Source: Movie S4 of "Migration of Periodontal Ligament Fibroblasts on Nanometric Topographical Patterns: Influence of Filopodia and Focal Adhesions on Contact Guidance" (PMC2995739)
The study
The authors culture fibroblasts from the human periodontal ligament (the tissue linking tooth root to bone), taken from extracted teeth of healthy patients, on non-patterned surfaces or on continuous or discontinuous nanogrooves made in photoresist on glass by laser interference lithography. They examine adhesion, spreading and migration.

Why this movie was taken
It is a closer view of cells on continuous nanogrooves, 100 nm deep with a 500 nm pitch. It is a single panel of phase-contrast video of live, unlabelled cells, so there are no fluorescent markers; grey levels are optical contrast only. Cells were kept at 37°C and 5% CO2 and filmed with a x10 or x20 objective. The methods give one image every 5 min for up to 24 h; the caption says 1 s of video is 1 h of real time. The time after seeding at the first frame is not stated. No clock, scale bar or groove-direction mark is visible in the frames checked.

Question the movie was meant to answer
What do the shape, edges and position of a fibroblast do over time on this surface?

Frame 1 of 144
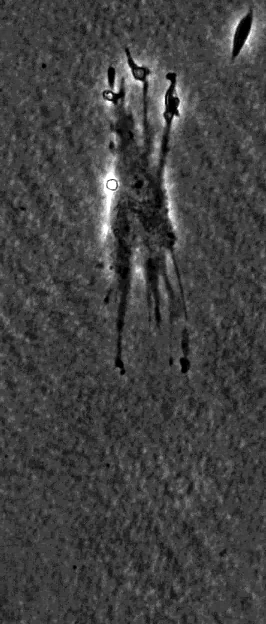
A periodontal ligament fibroblast moves by turning adhesion and contraction into directed traction. Integrins grip the adsorbed matrix, actin polymerisation pushes the membrane forward at the edges, and actomyosin bundles between adhesions pull the body along until the rear lets go. In the ligament, such cells lie among aligned collagen fibres that they build and tension. Here, grooves only 100 nm deep stand in for that alignment. In carcinoma cells on deeper submicrometre ridges, adhesions grow freely along the ridges but are confined across them, and shallower relief is predicted to confine them less (PMC5394287). The movie tests whether this shallow cue keeps the cell's shape, protrusions and travel on one axis.

The cell is already attached, spread thin and strongly elongated, so initial spreading is behind it. Its low, granular body, with a dark spot that may be a nucleolus and a bright refractile sphere at one flank, splits at both ends into several narrow, nearly parallel processes. That shared axis probably follows the grooves, which are not visible here. The processes end in dense knobs, larger and more looped at one end, suggesting thicker tips that are either anchored or retracting. No broad lamella marks a clear front, so direction cannot yet be assigned. A small, compact spindle-shaped cell nearby lies slightly tilted to this axis.

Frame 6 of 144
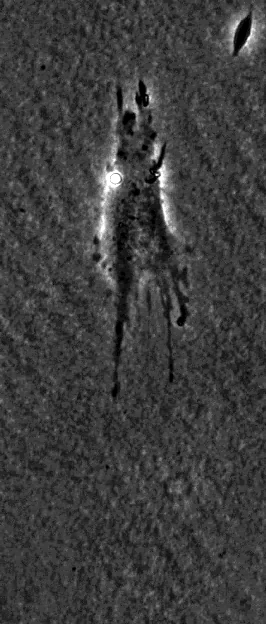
The fibroblast is polarising along its existing axis: the end with looped tips is withdrawing, while the opposite end holds on and reaches outward. Over about 25 minutes, the outer process at the looped end collapses fastest, mostly within the first two intervals. It crumples into a thick coil against the cell's flank, with a thin spike still pointing outward. That speed suggests adhesions failing under stored actomyosin tension, with slack membrane and cytoplasm bunching at the tip. Its neighbours shorten less steadily, and one re-extends before drawing back, so this end is not yet purely a tail.

At the other end, two narrow processes lengthen along the shared axis and the body's margin between them moves outward, but the knobbed outer process shortens. A knob therefore does not by itself mark a retracting tip. The fibroblast probably tests several parallel adhesion tracks and keeps those that hold. The presumed nucleolus shifts only slightly, so edge remodelling is outpacing nuclear movement. The compact neighbour stays put.

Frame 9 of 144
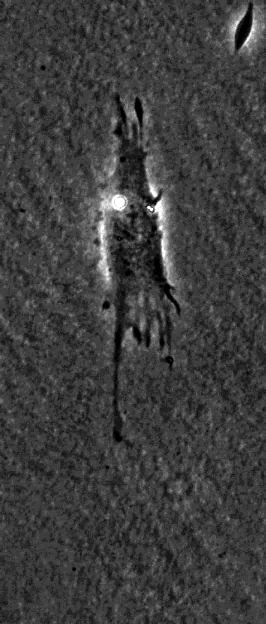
The fibroblast is now migrating as a whole, toward the end that was reaching outward. Over about 15 minutes, one flank process elongates steadily and becomes the dominant leader. The granular body follows, and the presumed nucleolus moves the same way, mostly in the first 10 minutes. At the opposite end the processes draw in and the cell narrows, so this end is acting as a tail, probably because adhesions there yield to actomyosin pulling. The collapsed process is carried along the flank while its spike shortens, as expected if its material is being reabsorbed.

The front stays selective: the second long process, extending earlier, now shortens, while the margin between the two advances as short parallel fingers. On the outer flank, an oblique fork appears and is reduced to a single short process, and the flared margin draws inward. Off-axis adhesions probably mature poorly here, which would fit groove guidance, though polarity alone could do the same.

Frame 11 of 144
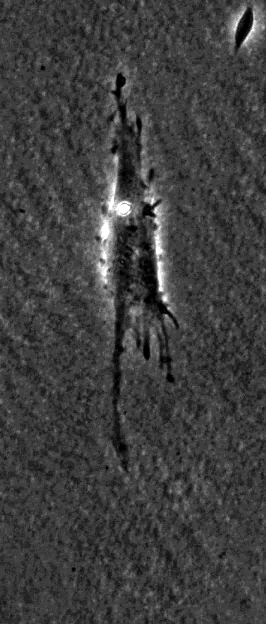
The fibroblast keeps advancing while its body is drawn into a narrower strip, so traction is now shared between a growing front and a rear that has not let go. The leading process lengthens steadily over 10 minutes, and the second long process, which had been shortening, extends again; the short fingers between them advance modestly. A small ring-like spot in the granular body also moves frontward, fastest in the first interval, though its ring shape fits a vesicle as well as a nucleolus.

The rear is less committed to withdrawal than I suggested: one process quickly re-extends backward, then stalls and becomes knobbed while its neighbour shortens. This probably reflects a brief protrusion at the tail, resisted by contraction. Meanwhile both flanks pull inward among small nubs that come and go. One dark point beside a flank has stayed put outside the cell since the first frame, so it is probably a speck on the substrate and not an attachment left behind. The collapsed flank process briefly lengthens, then compacts again. New growth remains mostly axial, consistent with groove guidance, although tension between the two ends would also narrow the cell.

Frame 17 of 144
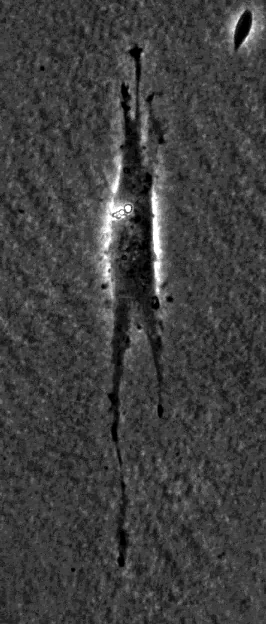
The fibroblast has paused its travel and is stretching from both ends, a tug-of-war that corrects my earlier reading of the looped end as a tail. Over 30 minutes the leading process keeps lengthening, thinning to a beaded thread with a thick tip. The looped end draws in sharply for about 5 minutes, then re-extends past its old position with fresh slender processes. The ring-like spot drifts frontward for about 10 minutes, then back to slightly behind its start, so the body probably follows whichever end pulls harder.

Protrusions are also being pruned. The fingers between the two front processes withdraw, leaving a cleft, while the second process stalls, then lengthens. The oblique flank fork collapses to a knob, and a sideways spur opposite is brief. This selective loss fits adhesions lasting longer along the grooves, but tension between opposed ends could likewise suppress side growth. The compact neighbour neither spreads nor travels.

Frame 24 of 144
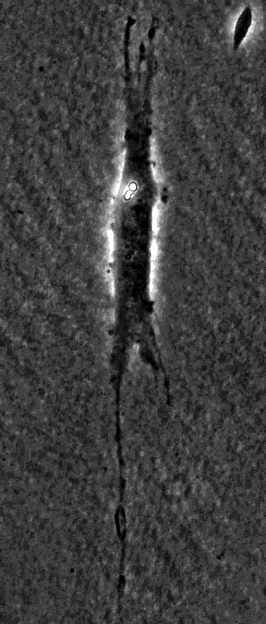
The fibroblast is still held between two opposed ends, but the looped end now makes the larger visible gains. For the first 10 minutes its central process dominates; then the two outer processes lengthen quickly and overtake it, before slowing. The ring-like spot drifts back and forth with little net displacement, so this protrusion has not yet become whole-cell migration.

The old leading process thins further and reaches beyond the field, so its tip can no longer be judged. An eye-shaped split opens along it and stays put for about 25 minutes, probably a thread divided around fixed attachments. Beside it, the second process forks; its new branch lengthens as the original withdraws, so adhesion tracks are being replaced. The cleft between these processes partly refills.

Brief spurs on both flanks vanish within about 5–10 minutes, and the body narrows. Sideways protrusion therefore starts here but rarely lasts, which fits poor adhesion maturation across the grooves, or suppression by axial tension.

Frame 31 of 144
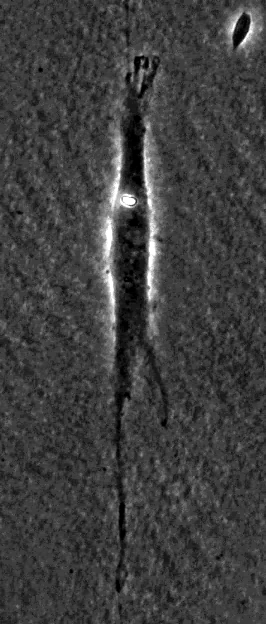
The fibroblast's tug-of-war tips back toward its original front, because the looped end loses its hold after briefly gaining ground. Over the first 15–25 minutes its outer processes shorten and re-extend in turn, and one thins to a thread reaching beyond the field. The group then draws in over the last 10 minutes, fastest at the end, crumpling into loops as its neck narrows. A faint line left ahead of them is probably a retraction fibre, suggesting that contraction outpaced adhesion release.

The body responds: a bright refractile pair, probably vesicles, droplets or a particle, shifts frontward mostly midway through, while the ring-like spot moves the same way and keeps going to the end. The pair also turns crosswise and merges in outline, though fusion cannot be distinguished from overlap.

At the front, the leading thread keeps its knob in place while its eye-shaped split closes. The forked process did not simply replace a branch, as I suggested: both branches run side by side, then join into one longer process. Flank spurs flare and smooth away, again leaving protrusion axial.

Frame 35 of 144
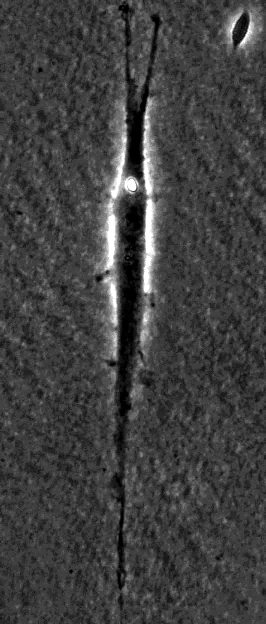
The fibroblast swings its traction back to the looped end, so that end's collapse 20 minutes ago was a brief slip. Two processes take over there. One grows quickly mid-interval, then slows; the other thickens along the faint line left during retraction and ends in a looped knob, while the short fingers between them disappear. Such a line, if a retraction fibre, still holds membrane and adhesions, so the cell was probably refilling an existing track. The other process splays slightly off axis, so alignment is not strict.

The body follows: the refractile pair moves toward this end and turns lengthwise, and what looks like the ring-like spot shifts the same way, mostly in the last 10 minutes. At the old front, the side process withdraws, but the long thread's knob stays put, so the cell is stretched and narrowed rather than released. A short spur grows past the fixed speck beside the flank; because that speck lay outside the cell from the start, the meeting need not mean an old attachment.

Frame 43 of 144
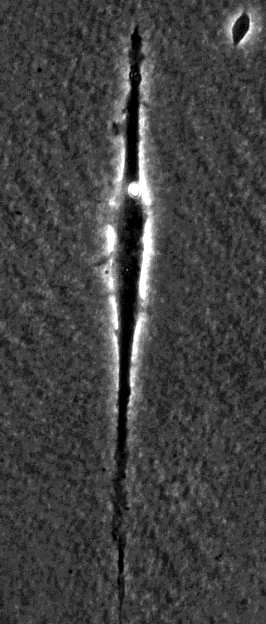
The looped end loses its grip again, and the fibroblast is left as a two-pointed spindle with one narrow stalk there. Release is sequential: the axial process coils into its base within about 15 minutes, while its slightly splayed partner first extends beyond the field, then collapses abruptly 25 to 35 minutes in. That order tempers my idea that refilling an old track gives lasting hold: alignment did not predict which process survived. The refractile pair creeps toward this end while the splayed process holds, then shifts frontward as it fails, consistent with actomyosin tension being rebalanced along the cell.

At the old front, the fixed knob finally disappears and the thread becomes thicker and frayed closer to the body, so cytoplasm is probably entering it or local contraction is gathering it. A side process nearby folds into the shaft and smooths away. The stalk then re-extends slightly, so this end is not yet a committed tail.

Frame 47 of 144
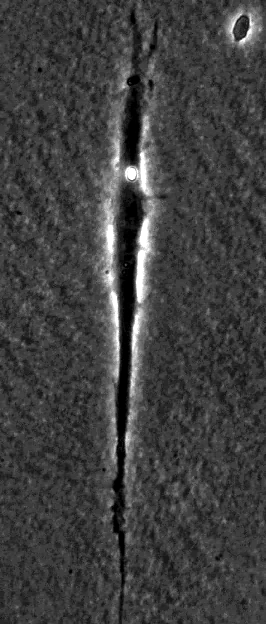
The fibroblast shifts its contents back toward the looped end and rebuilds protrusion there, so the stalk was a pause rather than a tail. Its tip first stays short while a dense knob forms lower on the stalk, then it lengthens. By the last 5 minutes, two thin, nearly parallel processes reach outward. The stalk behind the knob thickens as the refractile body moves toward this end, mainly in the middle 10 minutes. Cytoplasm is therefore probably entering the stalk before or alongside new growth.

At the old front, the frayed thickening gathers into a knob and then a lumpy mass, leaving only a fine thread beyond it that still leaves the field. Contraction probably draws cytoplasm in while distant adhesions hold the thread.

Sideways spurs come and go within about 5–10 minutes; a thin one is newly present at the body's shoulder. The compact neighbour loses its pointed ends slightly but stays put.

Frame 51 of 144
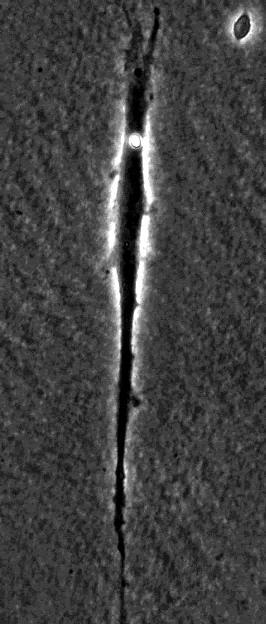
The fibroblast now commits more of its body to the looped end, so the protrusion rebuilt there is carrying load. The refractile body moves toward this end throughout the 20 minutes, faster in the second half. The small spot in the granular body follows over a shorter distance. The dense knob holds still for about 10 minutes, then shifts outward, so internal contents close in on it before it moves. The adhesions beyond it were probably already bearing traction.

The two processes diverge in fate: the axial one reaches the field edge, then thins and bends, while its partner thickens, lengthens and stalls with a knobbed tip. Their shared base fills in and broadens.

At the old front, the lumpy mass slims into a string of beads, probably as shortening relaxes and cytoplasm redistributes, but its thread still leaves the field. The cell is being stretched, not released. The shoulder spur is lost within 5 minutes; later flank stubs stay short.

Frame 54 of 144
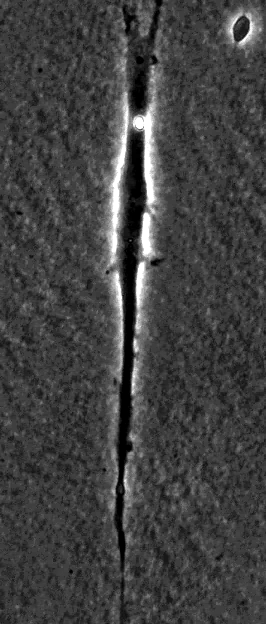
The fibroblast keeps transferring load to the looped end, where both processes are now engaged. Over 15 minutes the knob-tipped partner resumes growth and leaves the field within 5 minutes. The axial process, thin and bent before, thickens and forms irregular, looped outlines without withdrawing, so its thinning was not the start of collapse. The refractile body advances almost steadily toward them, while the dense knob barely moves at first and then shifts outward. The small spot in the body moves the same way only in the first 5 minutes, then slips back slightly. Cytoplasm near the tip is therefore probably being carried forward faster than the central body, which the far end may still restrain.

At that old front, the beads smooth further and a small eye-like gap opens, but the fine thread still leaves the field. Flank spurs appear and vanish within 5 minutes, and a new one sits at mid-body. Opposite it, a short stub points toward the fixed speck, but that speck is probably debris on the substrate, so no old attachment need be involved.

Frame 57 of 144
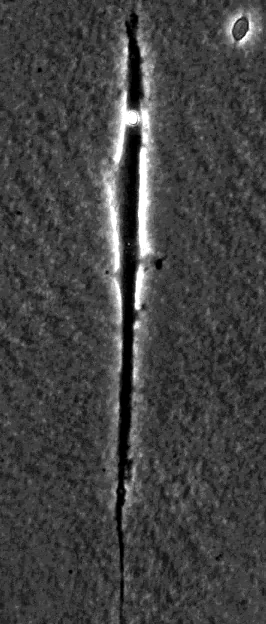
The fibroblast loses its hold at the looped end again, about 10 minutes after both processes there seemed engaged. The refractile body first advances further while both processes are still present. Within the next 5 minutes the splayed partner collapses into the shaft and the refractile body stalls. The remaining axial process then draws its tip back into view, leaving one tapered stalk. The refractile body and the small central spot slip slightly back toward the old front, as expected if failing adhesions leave the far end's pull unopposed. My reading of stable load transfer was therefore premature. This time the more axial process outlasts its partner, the reverse of the earlier collapse, so alignment alone still does not decide survival.

At the old front, the swollen part of the thread slims while its far end remains out of view. On one flank a thin margin flares outward, probably a small lamella. Opposite, the mid-body spur thins without being lost and then regains a dense knob, so this sideways protrusion is held at one site, probably by an adhesion there.

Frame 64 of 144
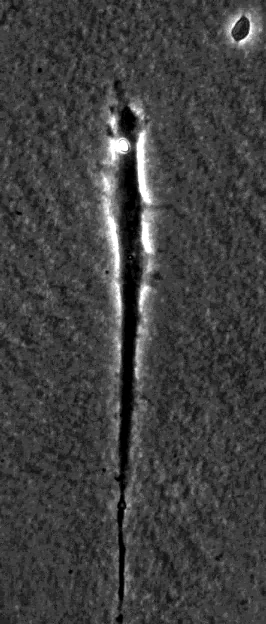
The fibroblast releases the looped end decisively, after one brief attempt to hold it. The stalk first shortens, then about 20 minutes in it sends two thin processes back outward. These vanish within 5 minutes, and the stalk crumples into a blunt knob, fastest in the final 5 minutes. The faint remnant beyond the knob is probably a retraction fibre or a last attached tip. The refractile body wavers until then, and only in the last 10 minutes moves sharply toward the old front. The small central spot follows over a much shorter distance, so the rear is compacting toward the body more than the whole cell is travelling.

At the old front, the thread thickens, its eye-like gap moves outward, and dense knobs appear near the field edge. Cytoplasm is probably being driven into a process that still holds, although its tip cannot be judged. The mid-body spur keeps its site for about 20 minutes more, some 35 minutes in all, before fading, while a new thin one projects from the shoulder. Sideways adhesions can therefore hold for a while, but neither spur has redirected the cell.

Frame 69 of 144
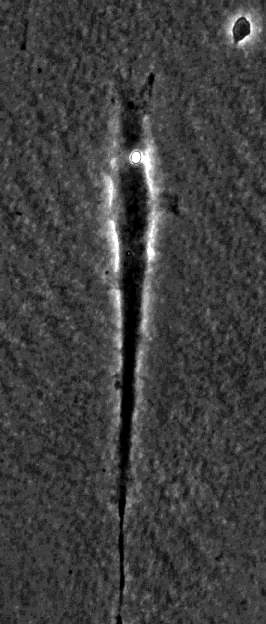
The fibroblast re-spreads the looped end it had just crumpled, so calling that release decisive was premature. Within 5 minutes short processes sprout around the blunt knob. One leads for about 10 minutes, then fades as an oblique partner with a dense tip takes over. The knob shrinks steadily and the surrounding bright halo weakens, suggesting that bunched membrane and cytoplasm are flattening into new protrusion. The refractile body barely moves lengthwise for 15 minutes, then slips toward the old front, while the small central spot shifts slightly the opposite way. This regrowth therefore does not yet pull the whole cell.

At the old front, the terminal knob draws inward for about 10 minutes, then the thread again reaches the field edge; its eye-like gap closes. That end probably slipped briefly and regained its hold.

The shoulder spur persists and broadens into a knobbed, fan-like tip as the nearby body widens. Sideways protrusion can therefore outlast 20 minutes, although other flank spurs still vanish quickly; groove guidance appears to bias adhesion rather than forbid off-axis growth.

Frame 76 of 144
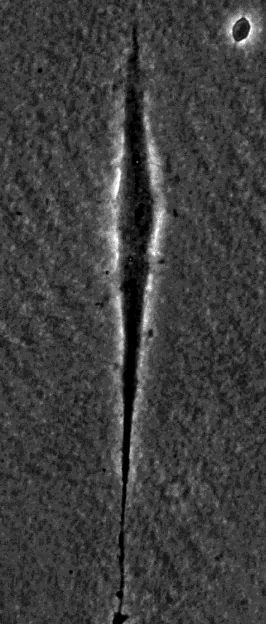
The fibroblast rebuilds the looped end as a single axial process and becomes a long spindle under tension from both ends. The axial tip re-emerges within 5 minutes and overtakes the oblique partner, which is lost by about 20 minutes. It grows fastest in the first 25 minutes, then stalls as a thin point. The small central spot drifts slightly toward the old front, so the body is stretched rather than carried along.

The refractile body vanishes within one 5-minute interval as this end flattens, and a much smaller dark spot is then visible at the same place. The spot may be what remains of it or an organelle it had hidden. Either way, the body was probably a particle or bleb shed from the cell, or a rounded lump that spread, so my vesicle or droplet reading and its use as a cytoplasmic tracer are less secure.

The shoulder spur shrinks and is lost while the flank beside it bulges into a corner, then softens: off-axis growth persisted but did not redirect the cell.

At the old front, the shaft thins and dense knobs gather near the field edge late on, suggesting either a slipping tip or local cytoplasm build-up.

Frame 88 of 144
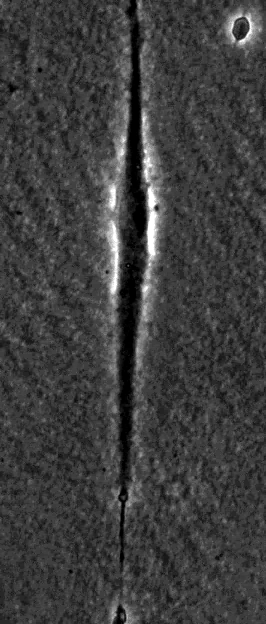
The fibroblast pulls itself into a longer, narrower spindle with both ends engaged, and no end wins over this hour. The looped end's stall was temporary: its thin point thickens into a blunt, dense tip that advances slowly for about 40 minutes, then leaves the field.

The old front first slips. Its knobbed tip withdraws inside the field within 10 minutes and stays short for about 20, supporting the slipping-tip reading. At about 35 minutes, within one interval, the thread meets a thick, dense body at the field edge, which then rounds into a looped knob. This could be the cell's own tip re-extended and swollen, or part of another cell arriving from outside; the view does not decide. A bead on the process becomes ring-like and stays nearly fixed, while the shaft behind it fills out and the thread beyond thins. Cytoplasm has probably advanced to an anchored site there.

The small central spot drifts slightly toward the old front, mostly late, so traction is nearly balanced. The body slims and its flank corner flattens, with halos brightening at the end, consistent with axial tension. No lasting side process forms. The compact neighbour stays put but is now rounder than the spindle it began as.

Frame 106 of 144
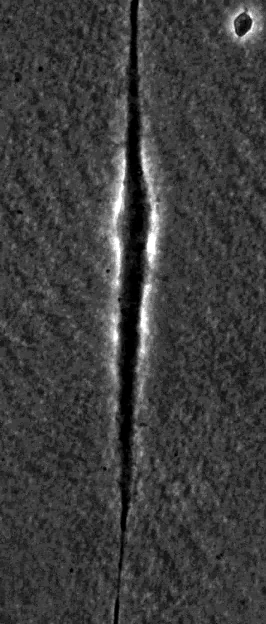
The fibroblast stays a taut two-ended spindle over these 90 minutes, but what happens at its old front is harder to assign. For about an hour the looped knob creeps steadily inward while the thread between it and the cell fades almost to nothing, so the knob looks like a compact body on the track more than a continuous tip. A short side spur appears on the thread just before they meet; within the next 5 minutes knob and spur are gone and a continuous process again leaves the field, later thinning to a smooth thread. Either the cell's own retracted tip was absorbed into renewed axial growth, or a piece of another cell on the same line met it. The ring-like bead darkens and smooths into the shaft, whose thick part now tapers just beyond it, which supports cytoplasm filling that site.

At the looped end, the process still leaves the field but thins, consistent with stretching or cytoplasm moving away. The small central spot drifts toward the old front during the first hour, while a second spot nearer the looped end barely moves until the last 30 minutes. My use of the central spot as a whole-body marker is therefore insecure; it may be a transported organelle. Flank nubs again fail to last.

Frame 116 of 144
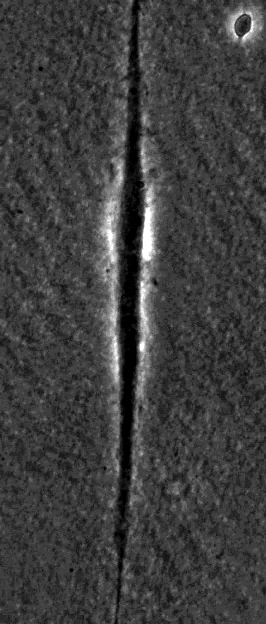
The fibroblast stays anchored at both ends and evens out into a more uniform spindle, as material probably moves from its swollen middle into both processes. Toward the old front, the thick shaft first ends in a dense knob at the old taper. The knob then moves outward, mostly between 15 and 25 minutes, and smooths into the shaft as the thread beyond stays in place and thins. This looks more like cytoplasm advancing along an anchored thread than new tip growth, although both tips are out of view.

The shaft toward the looped end also thickens slightly, so the thinning I reported there did not begin a release. The central bulge, probably around the nucleus, keeps its angled flanks for about 40 minutes, then slims a little in the last 10. Balanced axial tension could squeeze it this way, but flattening or loss of volume cannot be excluded. Flank nubs remain small and brief, and the compact neighbour stays put.

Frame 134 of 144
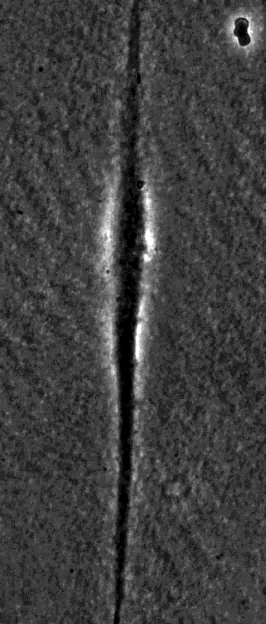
The fibroblast remains a single axial spindle held at both ends, but its thickness is redistributed over these 90 minutes. Toward the old front, the thread left by the advancing knob thickens early, and a smoothly tapered shaft then reaches the field edge. This supports cytoplasm filling a process that was already anchored. Toward the looped end, the shaft first stays thick and dark, then becomes paler in the last 30 minutes without narrowing much. It is probably flattening or passing cytoplasm toward the body, although neither tip is visible to show whether its grip has changed.

The central slimming I described does not continue: a low, paler bulge persists, and the flank below it draws inward late on. Small dark nubs appear beside that flank but none becomes a side process, so protrusion stays axial.

The compact neighbour shifts slightly and changes from oval to angular, then two-lobed. Blebbing, contraction or attempted division are all possible; no separation is visible.

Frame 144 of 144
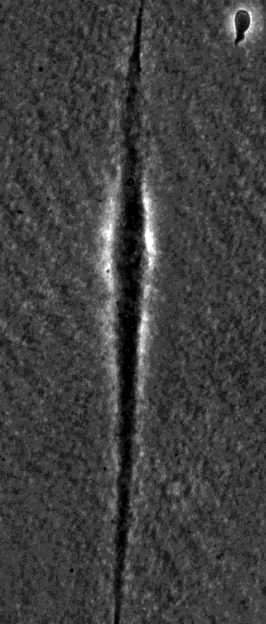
The fibroblast ends the movie as a narrow spindle still drawn toward both ends, while the looped end thins further. Over these 50 minutes its broad, pale process tapers to a thin thread at the field edge, mostly in the last 10–15 minutes. Cytoplasm is probably withdrawing while a distant attachment holds, although the tip is out of view. Toward the old front, the shaft and lower flank broaden slightly, suggesting some redistribution or flattening. A ring-like spot, probably the second spot followed earlier, moves from the flank onto the body, so it may be a vesicle or a particle carried on the surface.

Brief flank nubs again disappear. The movie thus shows edges remodelling far more than the body travels, and protrusions lasting mainly along one axis. Groove guidance would explain this, but this view alone cannot separate it from self-sustaining polarity.

The neighbour's two lobes become one rounded body with a tail, making completed division unlikely and blebbing or contraction more plausible.

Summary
A fibroblast moves when actin-driven edges gain adhesions, actomyosin pulls between them and weaker adhesions fail. Here those forces mostly stretched the cell. At the start it was broad, with several near-parallel processes at each end. By 40 min it was travelling toward its front, but by 1 h 20 min both ends were extending in a tug-of-war, and by 1.7 h the body had slid back by about half or more of that advance. The looped end then slipped and regrew repeatedly, drawing in at about 2.5, 3.4, 4.6 and 5.3 h, while the old front kept a long, thin process. By 6.3 h the looped end had been rebuilt as one axial process, leaving a single process at each end. The old front slipped into view at about 6.4 h. A dense knob then came inward from the field edge and was replaced by a continuous process at 8.3 h; it may be the cell's own tip or part of another cell. The thread there thickened into a tapered shaft by 11 h, probably filling with cytoplasm. At 11.9 h the cell was a narrow spindle leaving the field at both ends, its body only slightly displaced from its start.

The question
The movie answers partly. It shows clearly that the fibroblast narrows, at least doubles in length and simplifies to one process per end (frames 1, 24, 76, 144). Its edges remodel within 5–15 min, and the ends alternate between gaining and losing ground (frames 31, 35, 57, 64). Most flank spurs are brief, but one held for about 35 min and another for at least 25 without turning the cell (frames 54–61, 64–69). The body travels modestly, mostly along the axis and early on (frames 1–24). Groove direction is unmarked here and only one spread cell is followed. The wide-field sister movies help: on the same groove pattern most elongated cells share one axis (about 85% of outlines within 20°, against about 40% on the flat surface). This counts a few cells repeatedly, so it is only indicative. Many flat-surface cells are spindles too, so the shared axis, not elongation, points to guidance. From about 2 h, tips often leave the field, so full length and final grip are unknown.

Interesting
1. The looped end fails and recovers repeatedly, sometimes regrowing near a retraction remnant. This could be stick–slip adhesion with reused tracks. I am confident of the cycles but unsure of the cause. Paxillin imaging with traction measurement would test it. Partial myosin inhibition would be informative too, because in other cells alignment to fibres persists without myosin II (PMC5662575): the cycles might stop while the axis stays.

2. A thin thread thickens behind an advancing knob (frames 106–134), which could mean cytoplasm fills an already anchored process. My confidence is moderate, since thickness and phase contrast are confounded and the tip is hidden. A cytosolic volume dye and labelled microtubules in a wider field would separate filling from flattening, and would show who owns the knob seen in frames 83–100.

3. The compact neighbour never spreads; it goes from spindle to oval to rounded with a tail. It may be weakly adherent, dying or another cell type. I am confident of the shape change only. A viability dye and fibroblast markers would help.

The fixed point beside the flank lies outside the cell from the first frame and keeps its place on the substrate throughout, so it is probably debris, not a residual attachment.

